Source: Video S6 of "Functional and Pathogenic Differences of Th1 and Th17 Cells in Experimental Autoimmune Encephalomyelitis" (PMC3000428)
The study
The authors polarise mouse CD4+ T cells that recognise the myelin protein MOG into Th1 or Th17 cells, compare the disease they cause after transfer into mice, and test in culture whether they are cytotoxic to astrocytes.

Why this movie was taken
It tests candidate killing molecules. Primary astrocytes from newborn beta-actin GFP mice (green) were irradiated, treated with IFN-γ and TNF-α, and co-cultured with activated Th1 cells and MOG 35–55 peptide. Only the astrocytes are described as GFP-labelled; in the study, the area of intact fluorescent cells is the measure of survival. Three panels, all with Th1 cells: left, anti-FasL antibody; middle, granzyme B (GzmB) inhibitor; right, ZVAD, a pan-caspase inhibitor. There is no untreated panel. Fluorescent time-lapse; imaging was every 30 min over 48 h, but the printed clock runs from 5 to 42 h over 38 frames, so about 1 h per frame. No scale is given.

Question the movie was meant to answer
What happens to the astrocytes over time with Th1 cells under each blocking treatment, and do the three treatments differ?

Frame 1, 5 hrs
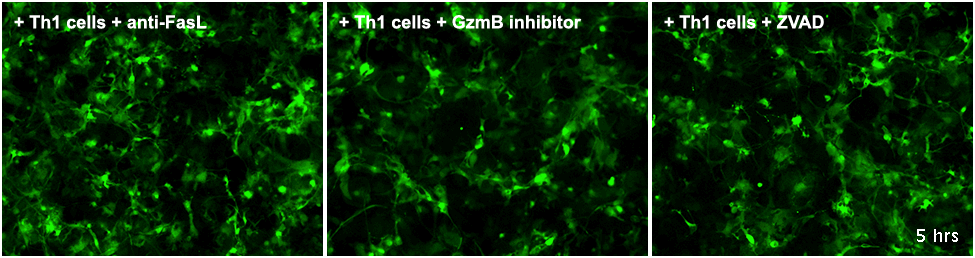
Astrocytes here are both the antigen-presenting cells and the potential victims of Th1 attack. IFN-γ and TNF-α pretreatment is known to raise MHC class II on astrocytes, and often Fas, so they can display MOG 35–55 to the CD4+ cells; irradiation limits division, so losses should not be masked by regrowth. A Th1 cell that recognises the peptide could kill by engaging Fas with FasL, which activates caspase-8, or by delivering granzyme B, which cleaves caspases and Bid. Anti-FasL and the GzmB inhibitor each block one route, while ZVAD blocks the caspases on which both largely converge. The Th1 cells are unlabelled, so their contacts must be inferred. GFP fills the astrocyte cytoplasm and should be lost when a dying cell's membrane fails.

At 5 h the astrocytes largely survive in all three cultures: spread bodies and long, branching processes still form an interwoven network, with thin processes intact in the close-up. Scattered compact, bright cells could be early casualties, but also thick or strongly expressing healthy cells; one frame cannot separate these. The GzmB-inhibitor field looks somewhat sparser, perhaps from uneven plating or earlier loss, so each culture is best judged against its own start.

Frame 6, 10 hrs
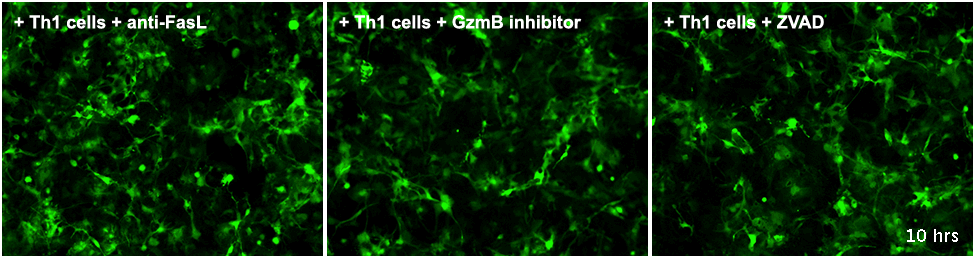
Astrocyte loss has begun locally, most clearly under anti-FasL, while most of the network in all three cultures stays attached and GFP-filled. Beside a gap in the anti-FasL layer, compact bright cells round up by 6–7 h and gather into a lumpy clump by 10 h. Meanwhile the neighbouring broad, flat astrocyte cytoplasm thins and pulls back into strands, widening the gap, and GFP-covered area falls to about 86% of its 5 h value. Other rounded cells fade after 8 h, consistent with GFP leaking through failed membranes, though detachment out of focus would look similar. In companion movies on the same clock, astrocytes without T cells keep almost all their area, so ordinary culture death is an unlikely cause. Th1 cells acting through a route other than FasL could explain it, but an unblocked Th1 culture has also barely changed by 10 h, so early differences between single fields mean little.

Under GzmB inhibitor, astrocytes mainly rearrange into a tighter chain, with a small gap clearing near the upper edge and little net loss (96% remains). Under ZVAD, coverage falls to 88% and some cells become spindly. A compact cell there has carried a beaded process since 5 h, so those beads are not fresh debris, while a smaller neighbour turns ragged at 10 h and could be injured or simply ruffling.

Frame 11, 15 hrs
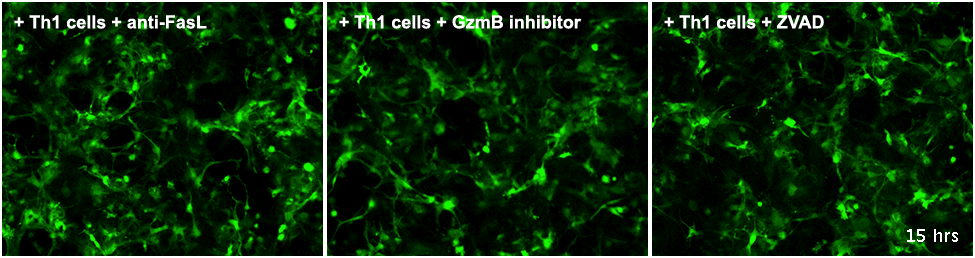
The astrocyte layer is now opening into a net, as much by cells pulling back as by outright death. Under anti-FasL, the broad, faint cytoplasm between cells withdraws and leaves rounded gaps bordered by taut processes. A gap at the left edge is sharply outlined by 11–12 h and holds small fragments at 13–14 h, and an oval one opens near the centre by 15 h. Two compact cells vanish between 10 and 11 h, consistent with lysis or detachment. However, the lumpy clump of 10 h separates into two smooth spheres by 11 h, one of which is still bright at 15 h, so it was not a disintegrating cell. A spindle-shaped astrocyte also shortens as a rounded cell meets its tip, then extends several thin branches by 14 h, so shape change alone does not mark a dying cell.

Under GzmB inhibitor, the main change is a new central gap: its faint cytoplasm withdraws from 11 h and is gone by 15 h, while another clears at the lower edge from 12 h. Cover elsewhere holds, leaving total GFP-covered area near 96% of its 5 h value, so this is local retraction rather than general loss. Under ZVAD, the ragged small cell stays bright amid scattered fragments while much of the network persists; its covered area, about 85%, matches the anti-FasL culture. Weakened adhesion or contraction could contribute alongside Th1 killing.

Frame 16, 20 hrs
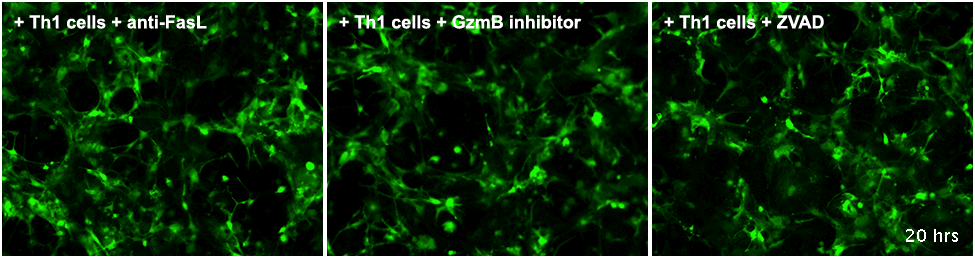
The astrocyte layer keeps condensing from a sheet into strands, and much of the change is retraction by cells that still hold their GFP. Under anti-FasL, the rounded gaps enlarge, most abruptly the one at the left edge, whose inner rim jumps outward at 18 h as processes bundle along it as if under tension. Under GzmB inhibitor, a new gap opens from 17 h as faint cytoplasm withdraws, stranding a small branched cell. The chain beside the large central gap loosens at 19–20 h, when compact bright cells stand out nearby, so retraction and perhaps some death continue with granzyme B inhibited.

One bright, ring-shaped cell there compacts by 17 h, then elongates and migrates with forked trailing processes. It is alive, another warning against reading compactness as death. It could be a microglial contaminant, since beta-actin GFP is not astrocyte-specific.

Under ZVAD, the network changes slowly in this interval, but it has already lost about 18% of its covered area, the same as anti-FasL. The GzmB-inhibitor culture, still at roughly 90–95%, has lost least so far. Caspase blockade therefore shows no special protection.

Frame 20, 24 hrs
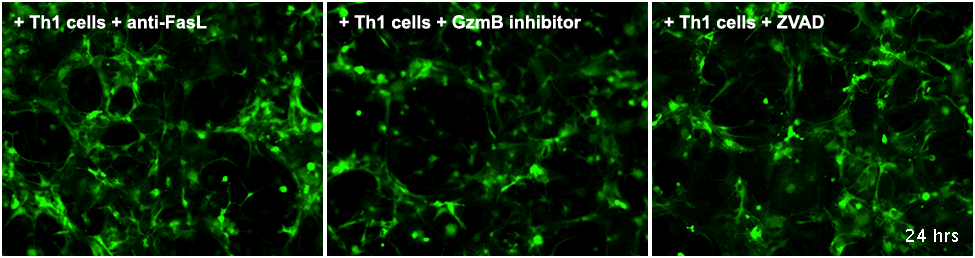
Under the GzmB inhibitor, the astrocyte bridge between two gaps now fails, and this culture has its steepest loss: GFP-covered area drops from about 95% to 69% of its 5 h value in four hours. At 20 h the bridge is a broad sheet. By 21 h it has drawn into tight clumps with radiating stalks, and by 22 h mainly one stalk spans the opening, so the gaps have nearly merged. This speed suggests contractile tension exceeding adhesion, perhaps after a few anchoring cells weaken or die. Compact, rounded cells then appear along the remnant at 23–24 h. Unblocked Th1 cultures in companion movies also lose cover quickly around these hours, while astrocytes without T cells do not, so the collapse belongs to the T-cell response and granzyme B inhibition has not prevented it.

The stranded branched cell keeps its processes through 23 h, but at 24 h a smooth, bright sphere sits almost exactly there. It has probably rounded up, through apoptosis or lost attachment, with its membrane still holding GFP. The forked migrating cell also retracts its processes and compacts, but its fate remains open.

Under anti-FasL, the gaps and taut rims largely persist; under ZVAD, some gap edges sharpen but most strands remain. Both lose cover slowly and in step, to about 78% and 76%.

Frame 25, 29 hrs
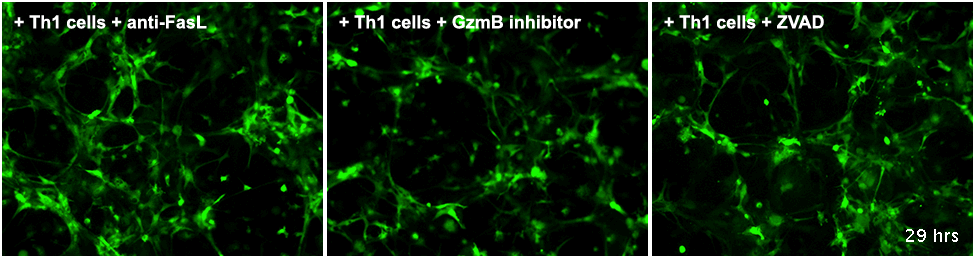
Under anti-FasL, astrocytes are still being lost from the gap rims with FasL blocked. At the right edge, the broad, GFP-filled cytoplasm bordering the lower gap breaks into fainter patches by 29 h, while neighbouring rounded cells disappear. Above it, a rounded cell becomes a cluster of lobes at 25–26 h, then one or two smooth spheres. This resembles apoptotic blebbing, but several rounded cells crowding together would look similar. Taut processes beneath it persist, so loss remains patchy.

Under GzmB inhibitor, the thin strand across the merged gap holds, so the collapse has slowed. The sphere I thought had probably rounded up, perhaps through apoptosis, shifts, becomes irregular from 26 h and grows short projections by 28–29 h; it probably survives, and apoptosis now looks less likely. A compact cell on the upper rim elongates too.

Under ZVAD, strands tighten around the upper gap and faint sheets thin below, so retraction proceeds despite caspase inhibition. No treatment clearly stands apart.

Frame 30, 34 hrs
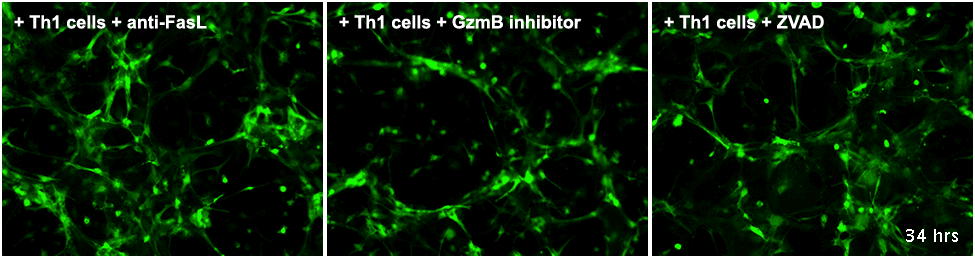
Astrocyte rims now break or consolidate in every culture, so no block has stabilised the layer. Under anti-FasL, the faint cell and slender processes linking the centre to the right-hand cluster disappear between 29 and 30 h, leaving one broad opening beside a condensed bundle. On the rim of the upper left gap, a bright rounded cell stands out at 33 h; by 34 h there are only small fragments there and the rim is broken. This is one of the clearer candidate deaths, with FasL blocked, though sudden detachment under tension could also tear the rim.

Under the GzmB inhibitor, the thin strand hanging from the upper rim, which had held at 29 h, is gone by 30 h. Cells on the lower rim, including a branched one, align into a continuous taut arc by 33–34 h, probably as surviving neighbours share the tension. Inside the gap, the former sphere that grew projections dims steadily from 30 h and is near background by 34 h, while a branched neighbour keeps its GFP. It therefore probably dies slowly after all, although spreading thin or lifting out of focus could contribute.

Under ZVAD, covered area falls from 71% to 58% of its start. A ruffled, granular cell compacts into a lobed mass by 30–31 h, then meets a small rounded cell by 33 h. The lobes could be caspase-independent blebbing, but retained GFP and movement also fit a living cell or a clump being pulled in.

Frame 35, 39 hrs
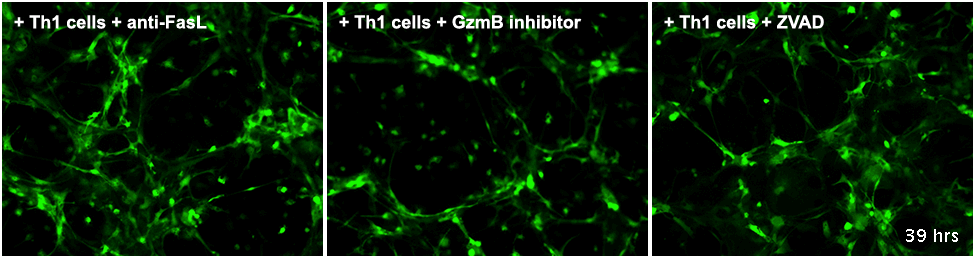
Under the GzmB inhibitor, astrocytes keep remodelling the gap's cables by retraction, with little sign of mass lysis. The upper rim ends in a tapered process at 34 h, which shortens to a blunt end by 35 h. The oblique cable beyond it then resolves into thin, parallel strands, joined to the rim only through a compact cell that stays bright to 39 h. This probably reflects a cell losing its grip on a shared load-bearing strand. A slender bipolar cell spanning the gap holds its body in place, but its upper process fades and its lower tip shrinks to a bead by 37–38 h, so its anchorage is thinning.

Inside the gap, one elongated cell rounds up by 36 h, while most isolated cells keep their GFP, so losing neighbours does not quickly kill them.

Under ZVAD, the long strand crossing the upper gaps thins after about 37 h, so late loss or retraction proceeds despite caspase inhibition. The anti-FasL network changes little. The treatments still do not separate.

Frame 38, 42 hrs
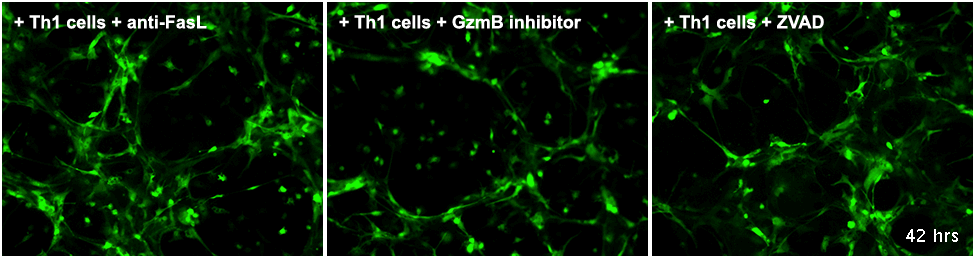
Under ZVAD, astrocytes are still retracting at the end of the movie, so caspase inhibition has not stopped the layer opening. Beside the right-hand gap, a broad, fan-shaped cell narrows and brightens from 39 to 42 h while the faint cytoplasm beside it withdraws, leaving a more sharply bordered gap. The brightening probably reflects the same GFP packed into a thicker cell body, which favours contraction over membrane failure. Rounded cells below it shift and persist, giving no clear sign of lysis.

Under GzmB inhibitor, the slender bipolar cell that spanned the gap loses both processes between 41 and 42 h and shortens to a compact body that keeps its GFP, so its anchorage has finally failed without lysis. The main cables and most isolated cells hold. Under anti-FasL, the network also holds, apart from a compact cell that turns irregular by 41 h, through blebbing or ruffling.

All three cultures end as gapped networks with many GFP-retaining astrocytes, covering about 58% (anti-FasL), 46% (GzmB inhibitor) and 53% (ZVAD) of their 5 h area. Two unblocked Th1 cultures in companion movies end at 47–54%, whereas astrocytes without T cells keep 94–108%. The loss therefore depends on Th1 cells, and no single block clearly reduces it. Redundant killing routes, or T-cell-driven retraction, would fit; with one field each, a modest protective effect remains possible and the blockers cannot be ranked.

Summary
Astrocytes pretreated with IFN-γ and TNF-α can probably present MOG peptide to Th1 cells, which could then kill through FasL–Fas or granzyme B; both routes largely use caspases. At 5 h, all three cultures are interwoven networks of spread, GFP-filled astrocytes. Local rounding and fading begin by 6–10 h, and by 15 h the cytoplasm between cells has withdrawn, leaving rounded gaps.

The layer then condenses under what looks like tension. With granzyme B inhibited, cover holds near 90–95% of its start until 19–20 h; then a bridge fails, two gaps merge and cover falls to 69% by 24 h, before survivors align into cables by 34 h. Under anti-FasL, loss is steadier; links across the centre vanish by 30 h and a gap rim breaks into fragments at 34 h. Under ZVAD, early loss matches anti-FasL, with a further fall at 29–34 h. All three end as coarse, gapped networks. Much of the change is retraction by GFP-retaining cells, with some probable death; the unlabelled Th1 cells are never seen acting.

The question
Largely answered for strong protection: there is none. At 42 h, GFP-covered area is about 58% (anti-FasL), 46% (GzmB inhibitor) and 53% (ZVAD) of its 5 h value. Companion movies on the same clock supply the missing controls: unblocked Th1 cultures end at 47–54%, while astrocytes alone keep 94–108% and astrocytes in Th1 supernatant about 103%. So the loss needs the Th1 cells themselves, not just their soluble products, and blocking FasL, granzyme B or caspases alone leaves it close to unblocked. Redundant killing routes, caspase-independent death, incomplete inhibition or T-cell-driven retraction could explain this. Anti-FasL keeps slightly more area, but with one field per condition that small difference, or any ranking, cannot be trusted.

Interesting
1. Astrocytes draw into cables around rounded gaps (GzmB inhibitor, 20–34 h), and similar cables form in unblocked Th1 cultures but not in astrocytes alone. Contractile tension may shrink GFP area without killing cells. I am confident of the retraction, less so of its cause. Adding blebbistatin or a ROCK inhibitor, with a membrane-impermeant death dye, would separate contraction from lysis.

2. Isolated GFP-positive cells persist inside the merged gap to 42 h, but not all: one that rounded up at 24 h grew projections by 28–29 h, then faded to background by 34 h. Some may resist killing or escape Th1 contact; some may be microglia. I am sure of the fading, less so that it is death rather than loss of focus. Labelled T cells, a death dye, and GFAP and Iba1 staining after imaging would test this.

3. Under ZVAD, cover is lost about as in unblocked Th1 cultures. Caspase-independent death is possible: in other cells, disabling caspase-8 can switch TNF-α-induced apoptosis to necroptosis [PMC9345959]. My confidence is low, since the lobed mass of 30–31 h keeps its GFP to 42 h and the early beads were already present at 5 h. Necrostatin-1, phospho-MLKL staining and a check for residual caspase-3 activity would test it.

